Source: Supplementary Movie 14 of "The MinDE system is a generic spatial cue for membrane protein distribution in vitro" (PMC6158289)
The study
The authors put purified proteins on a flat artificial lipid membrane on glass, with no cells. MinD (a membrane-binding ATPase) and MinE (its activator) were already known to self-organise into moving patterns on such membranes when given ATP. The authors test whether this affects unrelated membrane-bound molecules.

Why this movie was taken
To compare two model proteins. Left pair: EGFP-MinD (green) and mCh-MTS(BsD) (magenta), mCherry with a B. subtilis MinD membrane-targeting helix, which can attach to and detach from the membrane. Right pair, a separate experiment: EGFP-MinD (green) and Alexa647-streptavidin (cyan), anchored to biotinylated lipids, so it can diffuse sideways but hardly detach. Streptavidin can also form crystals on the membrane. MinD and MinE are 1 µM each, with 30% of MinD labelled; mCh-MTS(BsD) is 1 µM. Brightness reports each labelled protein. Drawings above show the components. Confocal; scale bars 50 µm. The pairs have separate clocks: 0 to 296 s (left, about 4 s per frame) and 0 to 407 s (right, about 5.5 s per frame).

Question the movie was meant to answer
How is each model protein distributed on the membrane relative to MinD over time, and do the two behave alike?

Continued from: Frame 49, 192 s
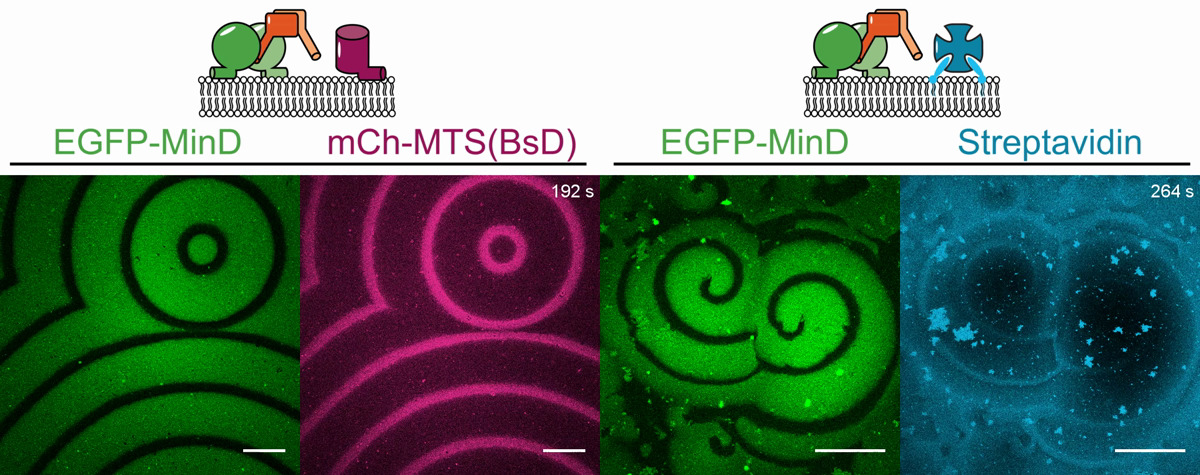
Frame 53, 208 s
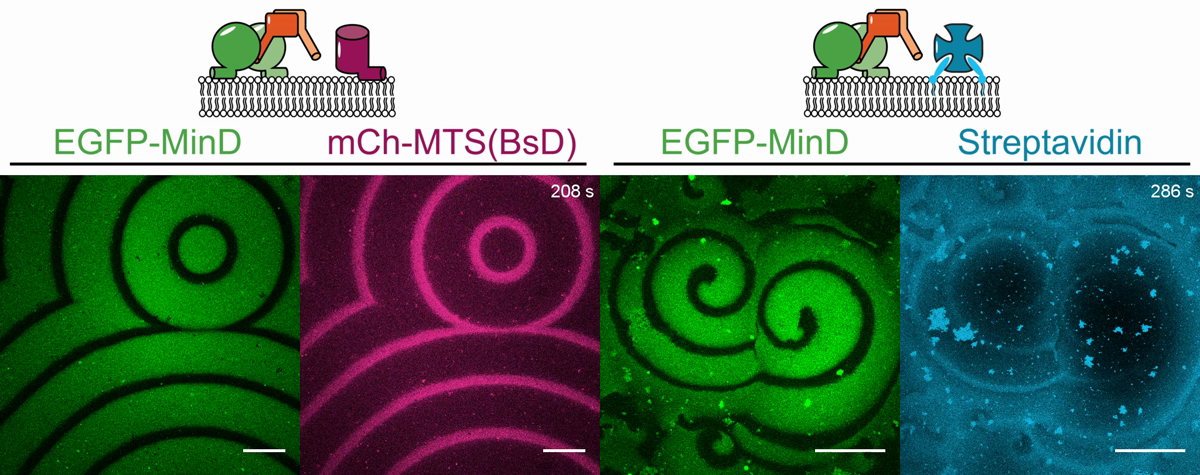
On the left, the third annihilation repeats the second about 96 s later. The older ring and facing arc merge, MinD closes in from both sides, and their two MinD-poor gaps shrink to one thin strip. mCh-MTS(BsD) narrows there to a single line without brightening, so it again does not pile up as the space closes; detachment remains the likeliest exit. The newest ring reaches about 80 µm across, still filled.

On the right, the spirals turn roughly another quarter, and their inner arms again approach across the seam. The notches clarify the role of the clumps: they stay beside fixed streptavidin clumps as the arm moves on, then largely fill with MinD within 10–20 s. Crystals or aggregates therefore probably delay MinD rebinding locally without stopping the wave. In the less depleted core, the faint streptavidin ridge moves outward with the arm toward the rim. Neither core refills, so this remains a small ripple on the lasting depletion.

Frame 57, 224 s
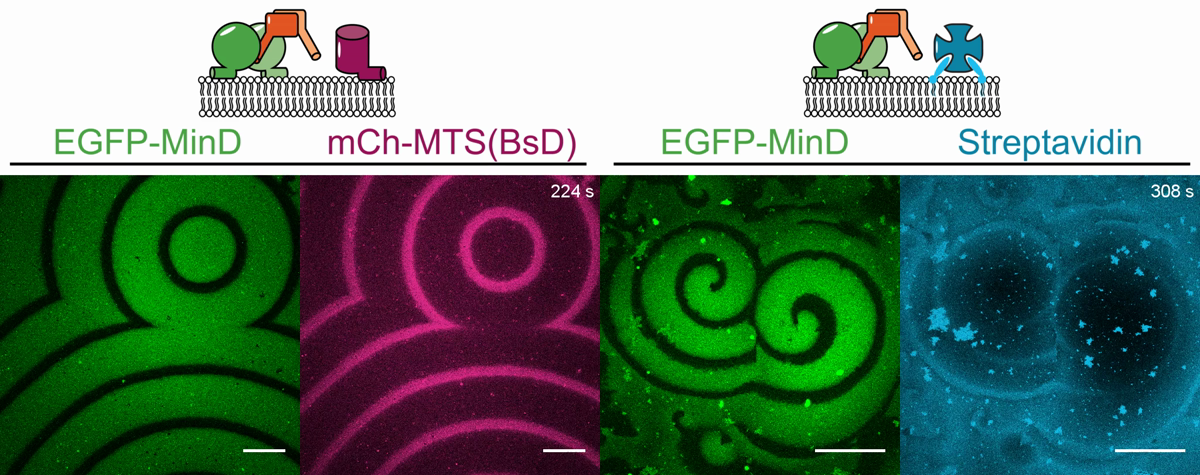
On the left, the third annihilation finishes. MinD fills the strip where ring and arc met, while mCh-MTS(BsD) fades there to background, leaving two cusps roughly 100 µm apart. This repeats the 128 s event about one cycle later, and mCh-MTS(BsD) shows no obvious residue of earlier cycles, as expected if detachment resets it. The newest ring reaches about 100 µm across, still filled, and its centre remains MinD-covered.

On the right, the spirals turn roughly another quarter, and their inner MinD-poor arms meet and join at the seam. A comparable meeting occurred about 80 s earlier on this clock, so one rotation takes roughly that long. Streptavidin's ridge in the less depleted core again merges with the rim as the arm arrives, so the ripple appears locked to rotation. Near the tip in the more depleted core, a MinD-poor notch is pinched off into a small spot, probably where an immobile clump delays MinD rebinding. Both cores remain depleted, and the depletion is still growing slowly: averaged over a rotation, streptavidin is down by nearly a tenth in the less depleted core and by about a fifth on the seam side of the other, with no loss in the surroundings.

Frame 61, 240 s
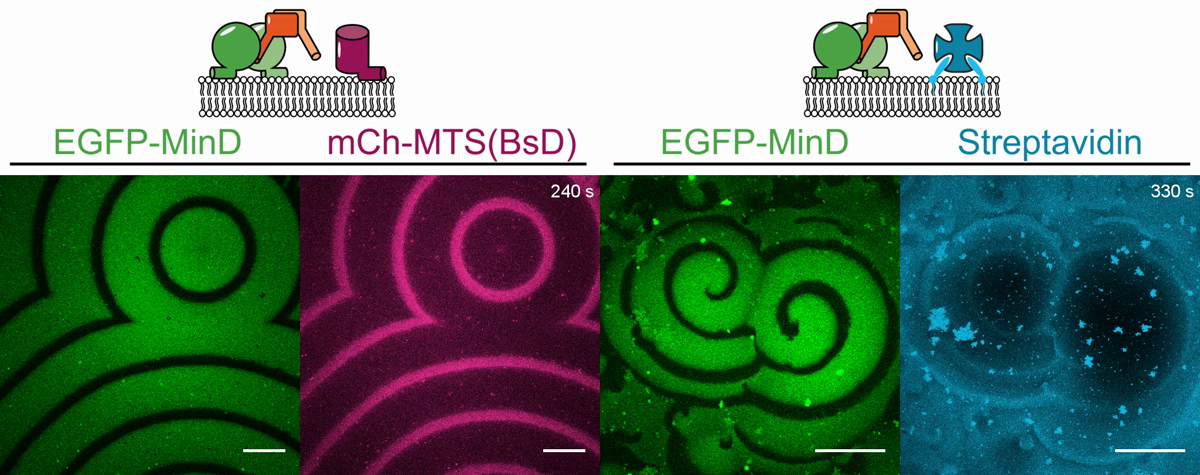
On the left, the target centre begins its third recorded cycle. MinD dims slightly at the centre of its disc, and a faint mCh-MTS(BsD) spot appears there in the last few seconds. Similar spots appeared near 48 and 144 s, each time slightly more advanced than the next, so the roughly 98 s pacemaker is still keeping time, with no sign that ATP or active protein is running short. The newest ring reaches about 125 µm across, still filled with mCh-MTS(BsD), and the cusps keep sliding apart.

On the right, the spirals turn roughly another quarter. MinD refills the upper part of the inner arms' contact, and the arms' meeting point slides along the seam while the thin MinD-poor line still links them. The small pinched-off spot near the tip largely fills with MinD, again suggesting a local delay in rebinding rather than permanent exclusion. Streptavidin's more depleted core keeps a straight, sharp edge along the seam, and a faint ridge follows the arm in the other core. Neither core refills, so anchored protein still does not reset with each cycle.

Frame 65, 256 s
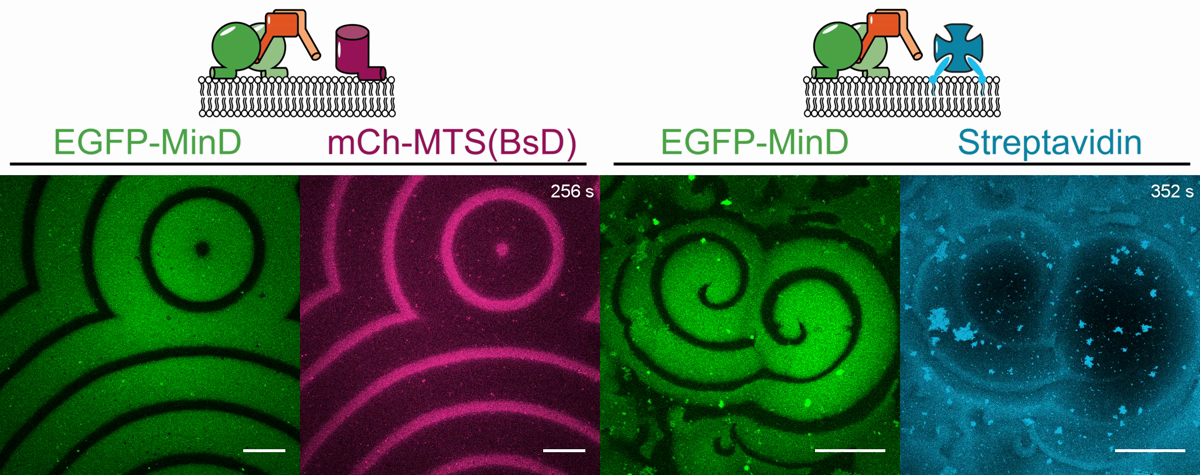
On the left, the target centre's third recorded cycle takes hold. MinD empties from the central spot, which deepens over successive frames into a hole nearly 20 µm wide, and mCh-MTS(BsD) brightens there in step. The same stage came at 64 and 160 s, so both the pacemaker and mCh-MTS(BsD)'s response still repeat every 98 s or so. The nearest mCh-MTS(BsD) ring has moved out to roughly 145 µm across, still bright, so rebinding from solution remains the likelier supply.

On the right, the spirals turn roughly another quarter. The thin MinD-poor line on the seam shortens and largely fills with MinD, separating one spiral's inner arm from the outer wavefront. It therefore behaves as a slow-to-refill trace of the sliding contact, not as a place that packed streptavidin closes to MinD for good. A notch on the arm fills with MinD while others appear farther along, again suggesting brief local delays in rebinding. Streptavidin's faint ridges shift with the arms, but neither core refills.

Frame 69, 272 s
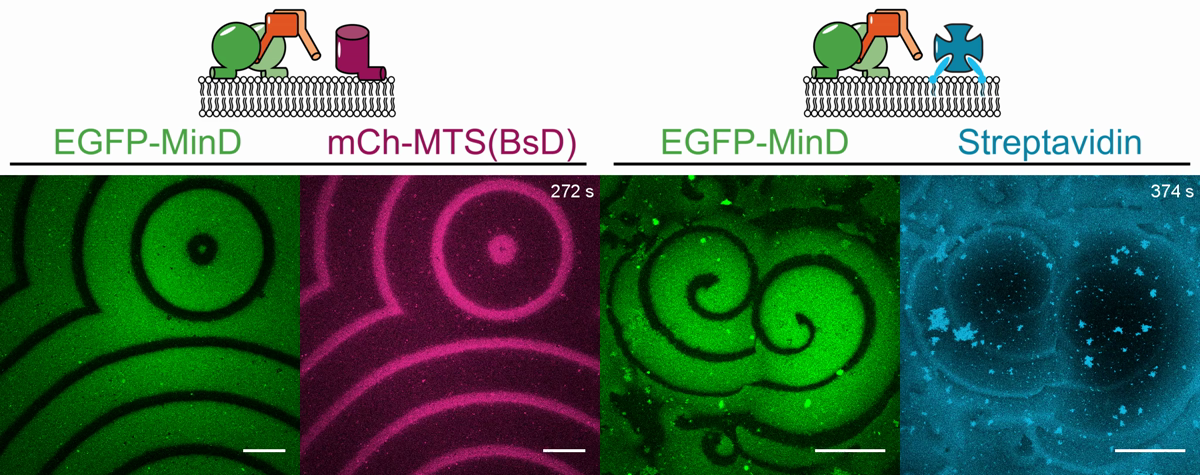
On the left, the target centre starts its third recorded ring on schedule. The MinD-poor hole widens to nearly 40 µm, then MinD returns as a small spot in its middle within about one frame (4 s), regaining more than half its level. mCh-MTS(BsD) has filled the hole and has lost only about a third of its central signal so far. MinD's return therefore again runs slightly ahead of mCh-MTS(BsD)'s loss, just as its release ran ahead of mCh-MTS(BsD)'s arrival. The previous ring reaches about 170 µm across and approaches the facing arc again.

On the right, the spirals turn up to another quarter, and their inner MinD-poor arms come almost into contact, roughly as the rotation period predicts. A small MinD-poor notch pinches off near the tip in the more depleted core and fills within one or two frames, another brief rebinding delay. Streptavidin's faint ridge in the less depleted core nears the rim with the arm, while both cores stay depleted. The small third spiral behaves differently: it has become tighter, with less MinD on average than at first, and its streptavidin dip has shrunk and grown shallower. Anchored protein can thus return within a few minutes, probably where waves push it away less effectively.

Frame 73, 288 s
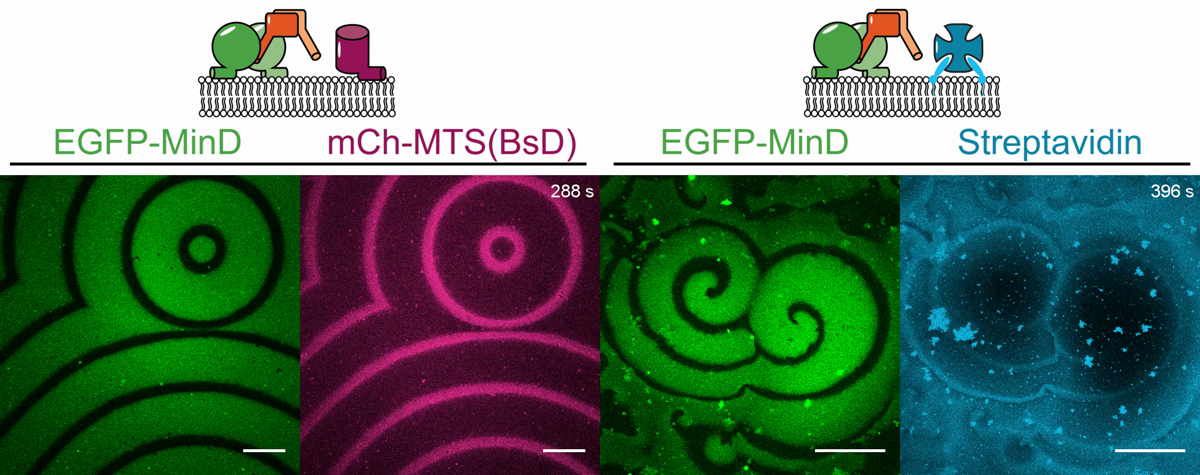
On the left, the system closes its third recorded cycle on the roughly 98 s schedule. MinD rebinds across the middle of the hole, so the spot becomes a ring nearly 60 µm across. mCh-MTS(BsD) hollows clearly within one frame (4 s) of MinD's return, a lag of about 2–3 s at half level, as at 176 s. It arrives after MinD's release with a similar or slightly longer lag, so the delay shows mCh-MTS(BsD) following MinD but does not single out displacement by rebinding MinD. The older ring, about 190 µm across, has squeezed the MinD band before the facing arc to a thin line, as at 192 s. Both mCh-MTS(BsD) lines stay bright without piling up.

On the right, the spirals turn up to another quarter. Their inner arms join at the seam about 80–90 s after the last meeting, while MinD starts refilling the contact just above. Streptavidin's faint ridge in the less depleted core merges into the rim, and another follows the kinked outer arm. Both cores remain depleted: after several rotations, anchored protein still ripples around a lasting pattern, while mCh-MTS(BsD) resets every cycle. That pattern has itself grown slowly: by now the less depleted core has lost about a sixth of its initial streptavidin and the seam-side edge of the other core has advanced by several micrometres.

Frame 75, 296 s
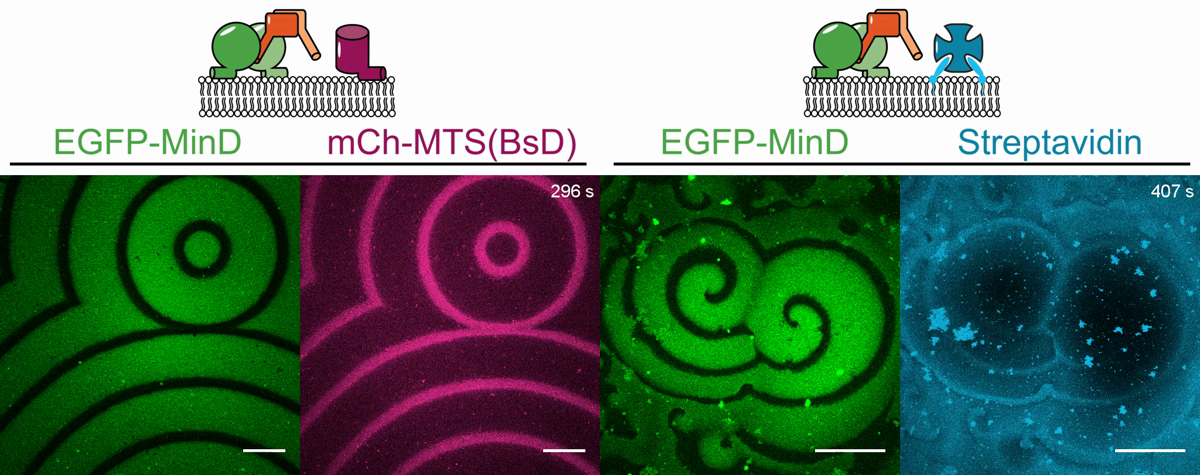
On the left, the fourth annihilation begins on schedule. MinD's thin remaining band between the older ring and the facing arc disappears within about 4 s, and their MinD-poor gaps fuse at the contact. mCh-MTS(BsD)'s two lines meet there without obvious extra brightening, while the newest ring keeps widening, still filled. The recording ends before this strip can clear.

On the right, the spirals turn only slightly further in 11 s. MinD refills more of the inner arms' contact, leaving a thin line along the seam that joins the sliding arms, as in earlier rotations. Streptavidin keeps its kinked faint ridge there, and neither core refills.

The two proteins thus both avoid MinD but do not behave alike: mCh-MTS(BsD) tracks each wave's gaps and resets, probably by detaching and rebinding, whereas anchored streptavidin ripples weakly around lasting depletions that grow slowly at the two main cores. Travelling MinDE waves are known to give net transport of membrane-anchored cargo (PMC8155659), so repeated displacement probably built that depletion. This movie shows its upkeep and slow growth rather than its onset.

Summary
MinD binds the membrane with ATP, and MinE triggers its release; this cycle drives travelling waves throughout both recordings. On the left, a target centre opens MinD-poor spots near 50, 148 and 246 s, a period of about 98 s. MinD returns inside each spot (about 75, 173 and 272 s), turning it into a ring that expands at about 0.7 µm/s. Rings meet and annihilate against arcs from a neighbouring source at about 0–20, 96–116 and 196–216 s, and again from about 292 s. mCh-MTS(BsD) fills each MinD-poor zone and disappears when MinD returns, probably by detaching and rebinding, with some lateral movement.

On the right (own clock, 0–407 s), two counter-rotating spirals turn about once every 80 s. Anchored streptavidin is already depleted around both cores at 0 s and stays so, with only faint ridges following the MinD-poor arms. Averaged over whole rotations, the depletion still grows slowly: the less depleted core loses about a sixth of its remaining streptavidin, and the other core's seam-side edge advances by several micrometres. Waves probably displaced most of it before recording, but that step was not seen.

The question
The two proteins are both scarce where MinD activity is strong, but they do not behave alike. mCh-MTS(BsD) is nearly MinD's complement, trailing it by only a few seconds: it occupies the rings at 0 s, a new central spot at 160 s and the widening ring at 224 s, and leaves no obvious trace behind. Its displayed brightness changes almost threefold with each wave. Streptavidin keeps broad depletions several wave features wide, which do not refill when MinD leaves (0, 110, 220, 308 and 407 s on the right clock); its wave-locked ripple in the cores is only about 5–15% of the local signal.

The movie answers the distribution question clearly. It answers the cause only partly: exchange and transport are not measured directly, the depletion's onset is missing, and wave geometries differ between preparations. Companion movies of the same paper support transport: an initially more even streptavidin layer becomes steadily more uneven under MinDE over about 40 minutes (Movie 4), and an existing depletion fades over minutes once MinD is forced off the membrane (Movie 5). Net transport of anchored cargo by travelling waves is also described in later work (PMC8155659).

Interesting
1. mCh-MTS(BsD) trails MinD in both directions: it enters 3–4 s after MinD's release and leaves 2–3 s after MinD's return (all three cycles). MinD may set the space available to it, but recording the channels one after the other could add to the delay. Confidence in the mechanism is low; faster, simultaneous imaging, single-molecule dwell times and varied MinD density would test this.

2. The two main cores differ in streptavidin depletion although their spirals turn at similar rates (about 80 and 83 s), and MinD is brighter where streptavidin is scarcer. The less depleted core is still deepening, while the dip at a small third spiral becomes smaller and shallower as that spiral tightens (late in the movie). Depletion may therefore reflect a balance between wave transport and back-diffusion, and crowding may feed back on MinD binding. The differences are clear, their cause uncertain; record from ATP addition and vary streptavidin density, with calibrated MinD intensity.

3. Notches in the right spiral's arm stay beside fixed streptavidin clumps, then fill with MinD within 10–20 s (about 264–286 s, right clock). Crystals or aggregates may delay MinD rebinding without stopping waves. Confidence is moderate; patterned immobile obstacles, or a streptavidin that cannot crystallise, would test this.

